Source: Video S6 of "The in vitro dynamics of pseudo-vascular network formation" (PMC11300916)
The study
The authors film several cancer cell lines (brain, breast, head and neck, skin) in a tube-formation assay used to study vasculogenic mimicry, in which cancer cells themselves make vessel-like structures. They measure the network features over time with image analysis, compare the cell lines and test drugs.

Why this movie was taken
It is the example movie for MOC2, a mouse head and neck squamous carcinoma line, in a set with one movie per cell line. Cells (60,000 in 300 µl of endothelial medium EBM-2) were seeded on a layer of basement membrane extract in a 24-well plate. No drug is named for this movie, so it is probably untreated. It is label-free phase contrast at 4x on an Incucyte S3; grey levels are not a marker. Single panel, one image per hour; the printed clock runs from 0 h to 2 d 23 h (71 h). Whether clock zero is exactly seeding is not stated. Field 4.34 x 3.25 mm; scale bar 1 mm.

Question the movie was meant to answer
How are MOC2 cells arranged on this matrix, and does the arrangement change over time?

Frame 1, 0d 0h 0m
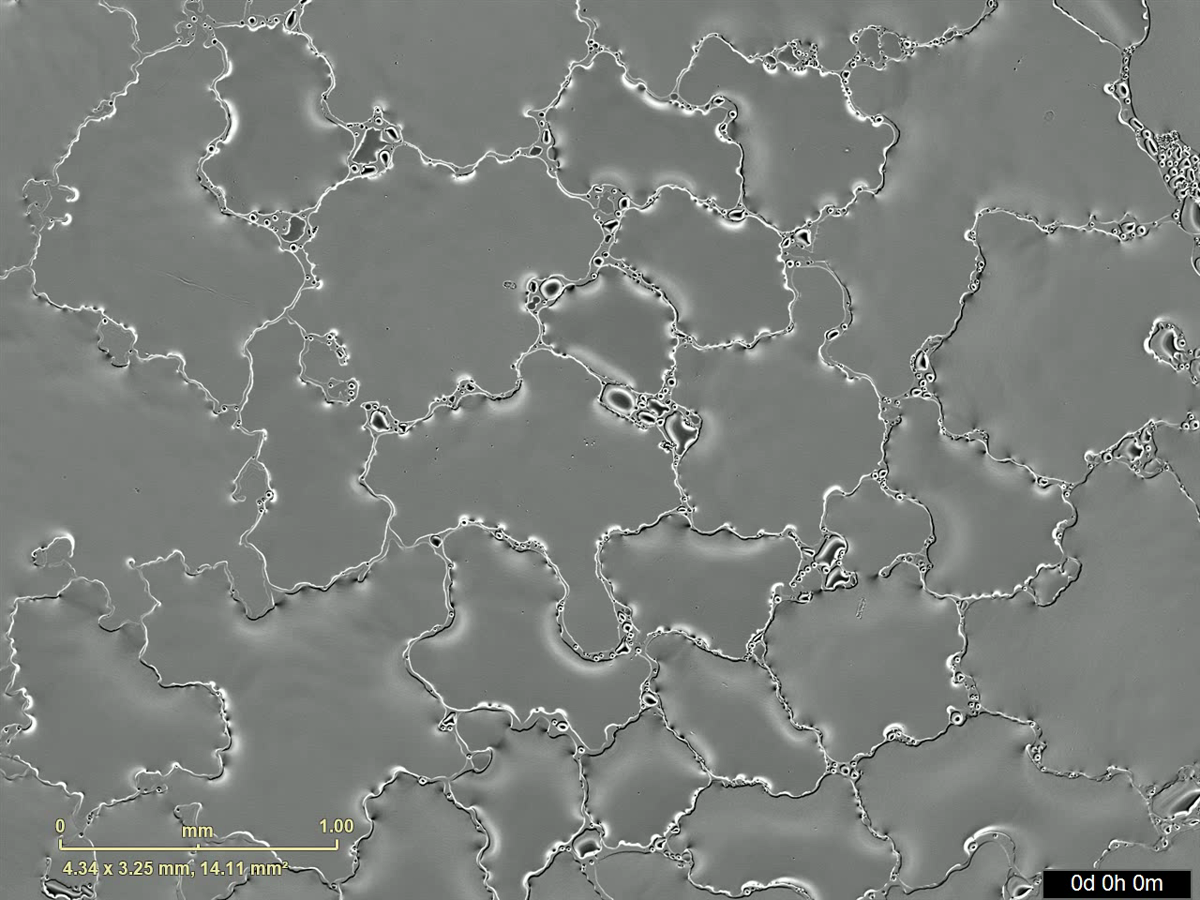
No MOC2 cells can be made out yet; the branched pattern is most likely liquid, probably condensed water on the plate plastic, and not a cell network. Its lines are smooth, often doubled, rims around flat patches 0.5 to 1 mm across, with round droplets of very different sizes trapped where the rims meet. Cells would instead show nuclei, granular bodies of similar size and spiky edges. First images of wells holding other cell lines in the same study, MOC1 and B16-F10, show the same kind of pattern, which argues that the cells did not make it.

The sharp plane therefore probably lies at the plastic, below the gel and the cells, so attachment, spacing and shape cannot be judged at this hour. The extract is a soft gel, typically rich in laminin and collagen IV. In this kind of assay, cells bind it through integrins, pull on it with actomyosin, crawl toward one another and hold together by cell-cell adhesion. Tension then thins cords and merges meshes, while proliferation or spreading could refill the gaps.

This image cannot serve as a starting point for the network. The first useful evidence will be an image focused on the gel surface, and even then phase contrast shows neither lumens nor endothelial genes.

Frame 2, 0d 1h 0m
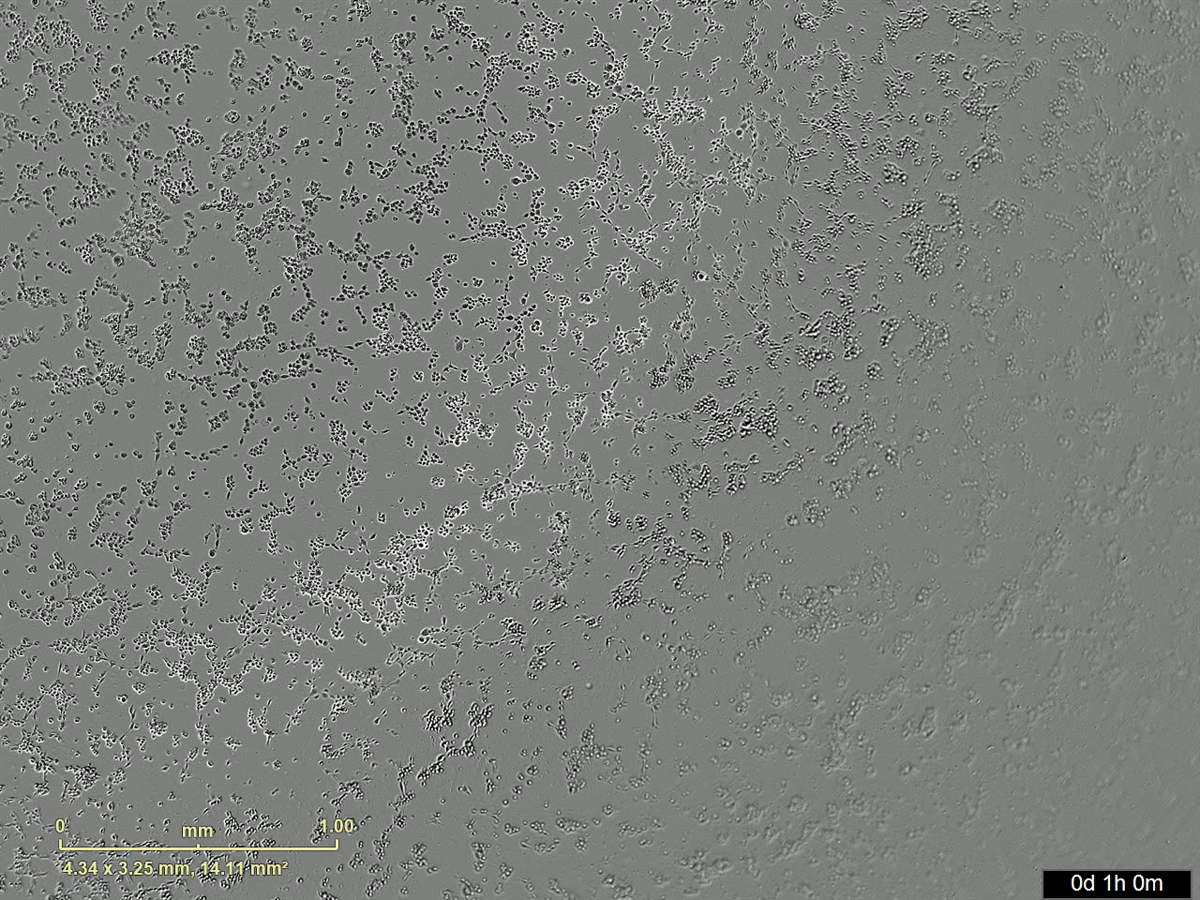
MOC2 cells here are at an early stage of assembly: they sit on the matrix as rounded single cells, clumps of a few to dozens, and short chains. Some cells are already spindle-shaped or bridge neighbouring clumps, so attachment and the first cell-cell contacts are under way, probably through integrins and cadherins, but no closed meshwork spans the field.

The cells lie scattered across the whole area with no trace of the lines seen at 0 h, as expected if those were a liquid film and not cords. Even spacing, small clumps and mostly round bodies fit recent seeding, so this frame is the baseline for the network. The clumps could have settled as clumps or formed by quick contact after landing; one frame cannot tell.

Cells toward one side are out of focus, probably because the gel surface is uneven, so their shape and contacts cannot be judged there.

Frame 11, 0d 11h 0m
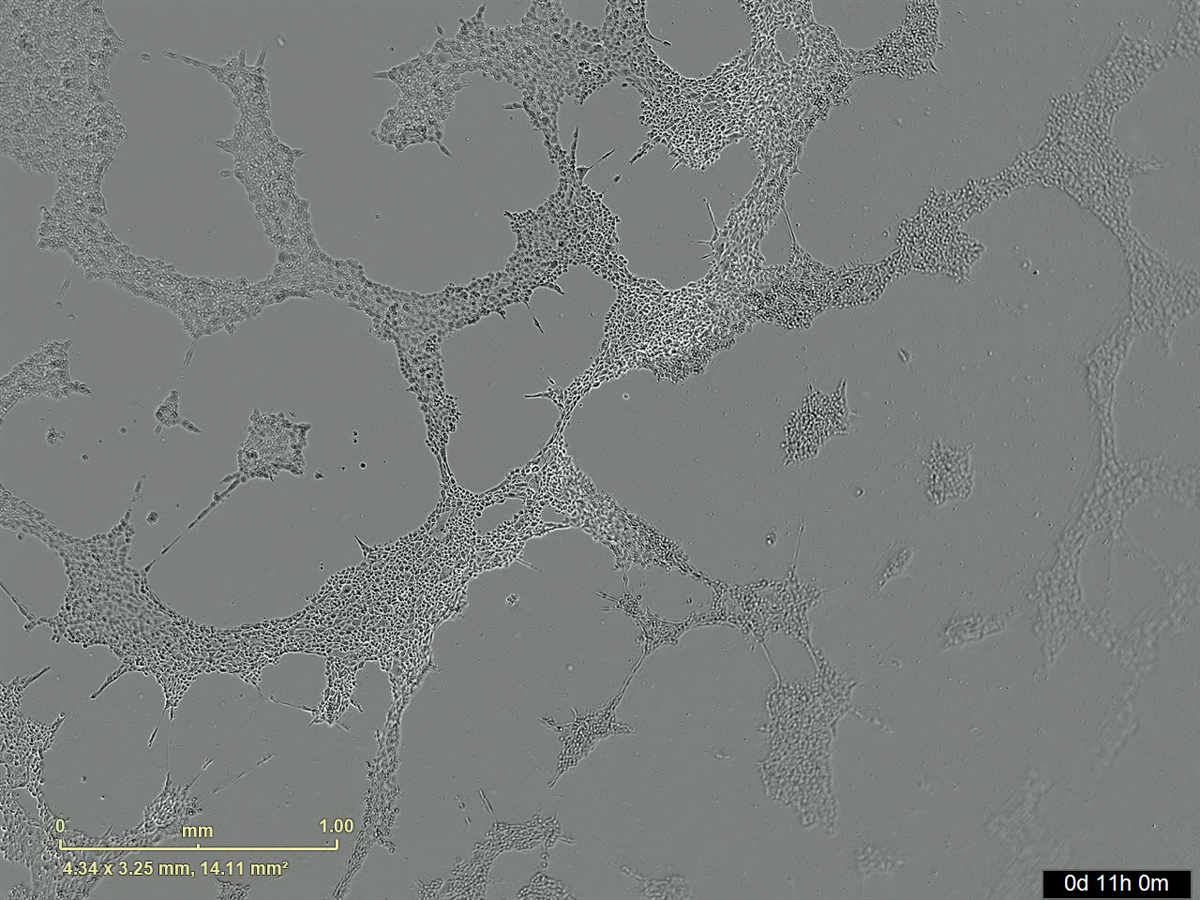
MOC2 cells have built a connected network within these ten hours, then coarsened it. Within about three hours, scattered clumps linked through spindle-shaped cells into a fine mesh. By about 6 h, neighbouring strands had merged and small meshes had closed. Later change was slower, mainly thickening and compaction.

The cords are now often 100 to 300 µm wide, packed with cobblestone-like cells, between nearly cleared matrix. Gathering of existing cells explains this better than division, given the short time and the emptied gaps. Migration, cell-cell adhesion and actomyosin pulling probably combine: in A431 carcinoma cells on Matrigel, blocking myosin II slows the opening of cell-free gaps (PMC6834294). Gel deformation may also carry cells, but is not measured here.

Smooth concave edges and narrow necks of elongated cells suggest tension along the cords. Some clusters were left as islands, while spiky edge cells still probe the matrix. One island is now tied to a large cord by a single-file chain about 0.5 mm long that reaches a spike on the cord's edge. Single stretched cells have spanned or probed this gap on and off since about 4 h, so this is a stretched, intermittent link and not a first approach.

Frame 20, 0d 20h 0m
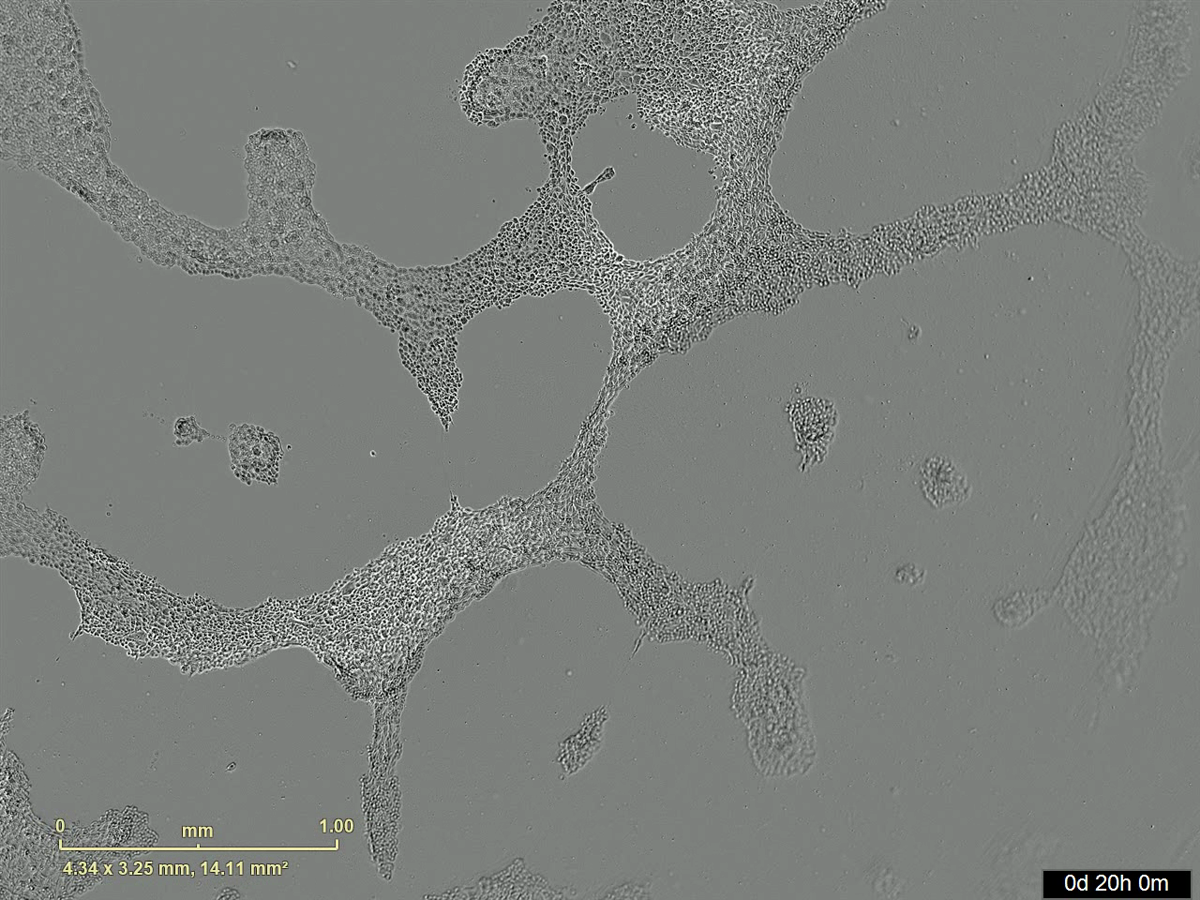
The MOC2 network is now losing links as well as compacting, as expected where pulling outweighs adhesion at the thinnest points. The cord between the upper and lower branches, already a narrow neck at 11 h, thinned further and parted between 17 and 19 h. Its tapered stumps then drew apart to about 0.25 mm by 20 h, which supports earlier tension, though active retraction of the ends would look similar. The parallel neck survived and thickened as cells moved or were drawn into it, so the two branches stay joined.

The island's single-file chain was the first link to go: by 12 h it had parted in its middle, leaving a short file on the island and a spike on the cord, and both were then drawn in. By 13 h, small gaps inside the lower junction had closed and a lower cluster had lost its thread to the network. Most spiky edge cells have since pulled back, leaving smooth margins, blunt free ends and rounder islands. Strong cell-cell cohesion plus a contractile edge probably drives this, acting like surface tension. No obvious shedding suggests cell death at the break.

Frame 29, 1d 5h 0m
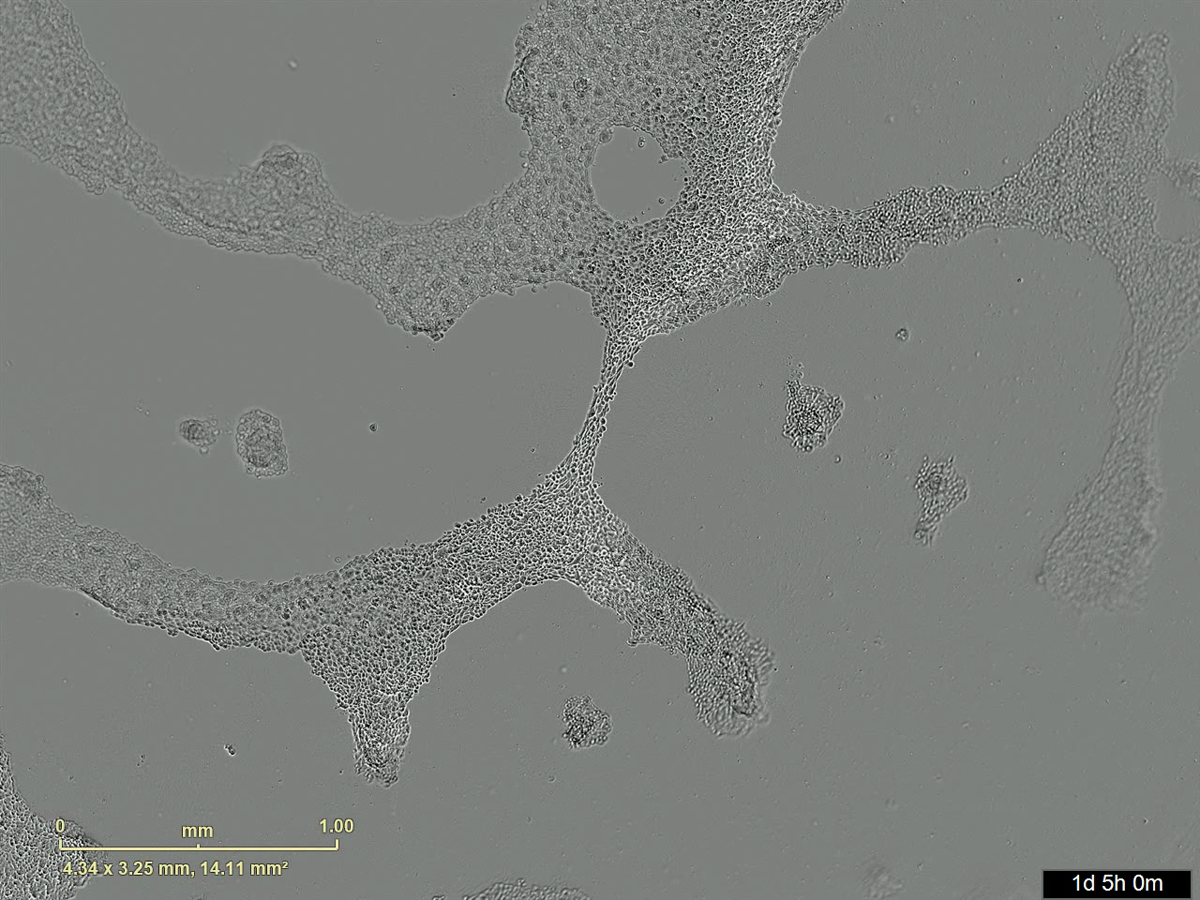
The MOC2 network is now mainly shortening and rounding its free parts while its remaining main links hold. The upper stump of the broken cord and the lowest spur each pulled back about 0.3 mm in nine hours and became blunter, and the side buds shrank toward their parent cords. Cells also closed in around the upper mesh, narrowing its gap from roughly 0.5 to 0.35 mm as the adjoining lobe merged into a broad sheet. Cohesion plus contractility would explain all this; collective crawling could contribute.

The surviving neck has thinned to a few elongated cells across, reversing the thickening I noted earlier. Cells are probably being stretched or drained into the junctions, making this the likeliest next break.

Separate groups can still join: a small cluster and a larger island linked by a thread around 25 to 26 h, and by 29 h the cluster was drawn in as a short tail. The cells thus remain motile and adhesive, so gathering is not over.

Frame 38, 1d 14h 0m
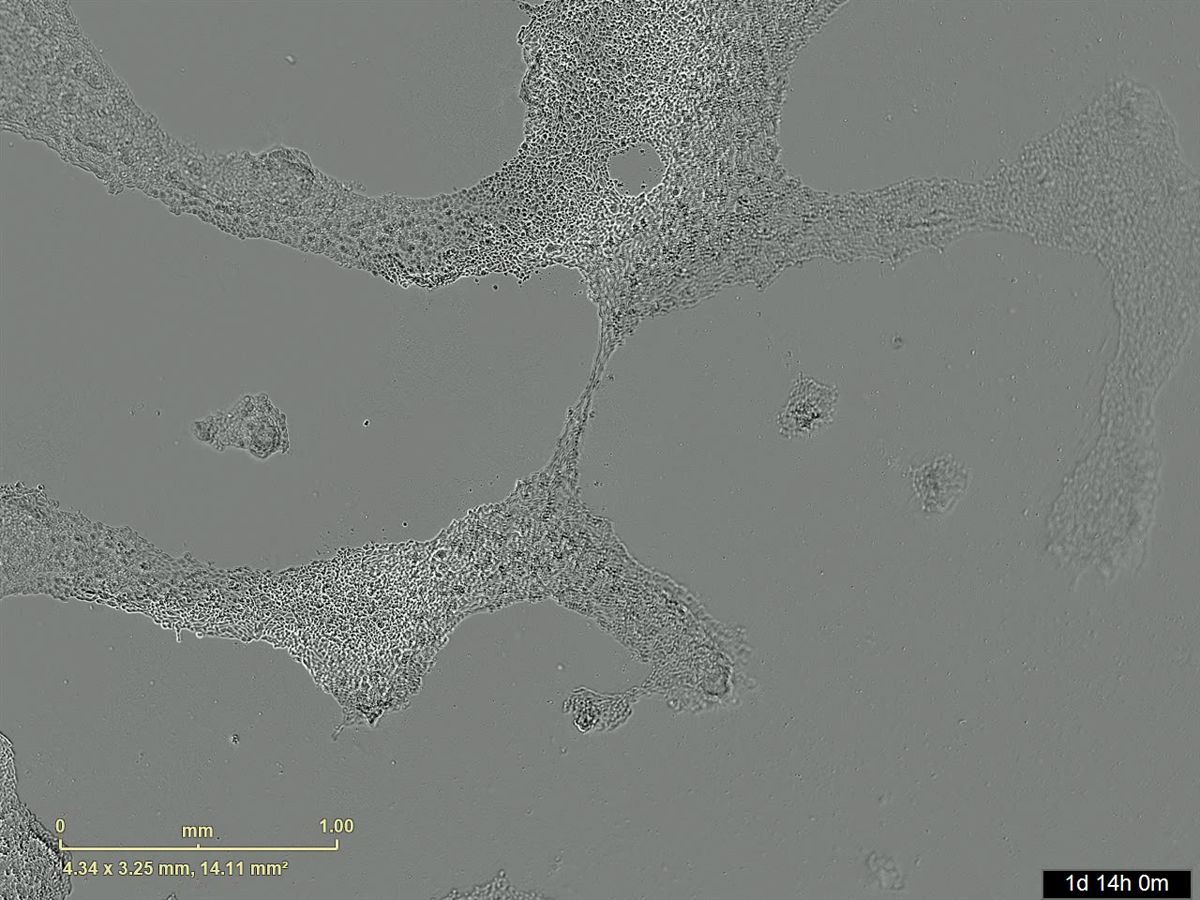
The MOC2 network keeps compacting, but its cells also build new contacts. The island below the lower right arm sent out spiky cells from about 32 h, and by 35 h a thin file of cells had crossed the roughly 0.3 mm gap and touched the arm; by 37 h it was several cells wide. The island's body barely moved, so protrusion and crawling probably made the link, though the facing edge of the arm also shifted somewhat closer. The two left islands also came into contact at about 36 to 37 h and had joined by 38 h.

Cells around the upper mesh narrowed its gap from about 0.35 to 0.2 mm. The old upper stump is now nearly flush with its cord, and the lowest spur shortened about 0.2 mm into a broad point, both consistent with tension-driven smoothing.

The surviving neck has not broken, but its upper part thinned to a narrow strand of elongated cells. It did so without obvious lengthening, which favours cells moving into the junctions over pure stretching. Cell-cell adhesion is evidently still holding the strand together.

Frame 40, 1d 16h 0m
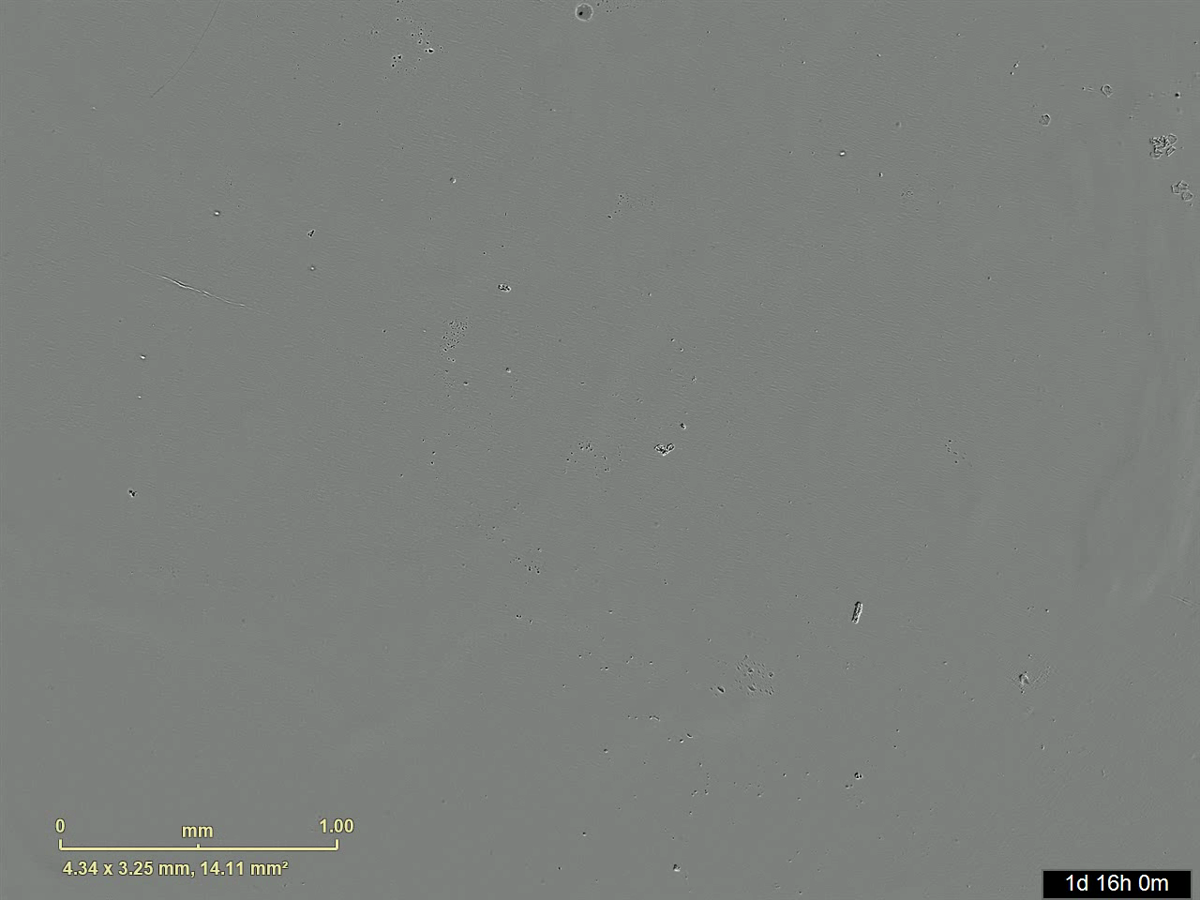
The MOC2 network most likely remains in place, because the near-empty field, already present at 39 h, is better explained by focus falling on another plane, probably the plastic under the gel, than by cell loss. Faint shading still follows the lower cord and its spur, the right arm and its descending limb, and the margins of the upper branch, as expected if those cell masses were strongly defocused. The sharp scratch and scattered specks fit a hard surface better than living cells, and several of them can also be found at the same places in the 0 h image, when the plastic was probably in focus too.

The biological alternatives fit poorly. Carcinoma cells could not crawl out of a field several millimetres wide between 38 and 39 h, and mass death would usually leave rounded cells and debris where the cords lay. Contracting cells can peel a sheet or gel away, but that should not leave shading where the cords were.

This frame therefore gives no evidence of collapse, and it cannot show whether the thin neck or the new island bridge still holds. A return of the same cords in later frames would confirm this reading.

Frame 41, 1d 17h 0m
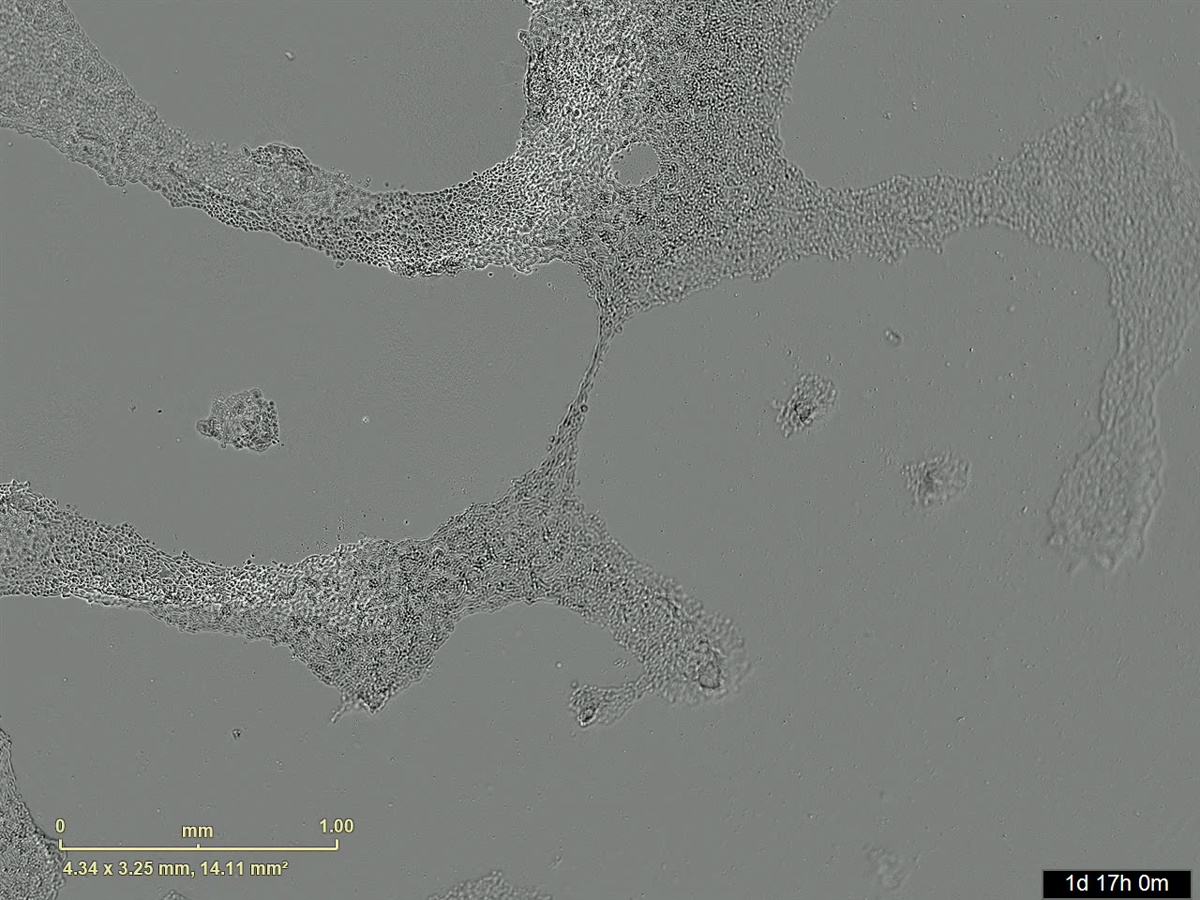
The MOC2 network stayed intact through the apparent blank. The same cords, islands and upper mesh are back within one hour, whereas first assembly took about ten, so regrowth is excluded and the loss-of-focus reading of 40 h is confirmed.

The surviving neck still joins the two branches through a strand only about two or three elongated cells wide at its thinnest. Cells aligned along it and fanning into both junctions fit a link under tension, with cell-cell adhesion, and probably attachment to the matrix, resisting rupture.

The island's new bridge to the lower right arm has also held and is now a continuous band several cells wide, so the contact was more than a brief touch. More cells probably crawled into it, or the island is being drawn in. The upper mesh, now roughly 0.17 mm across, is still open and has at most narrowed slightly since 38 h.

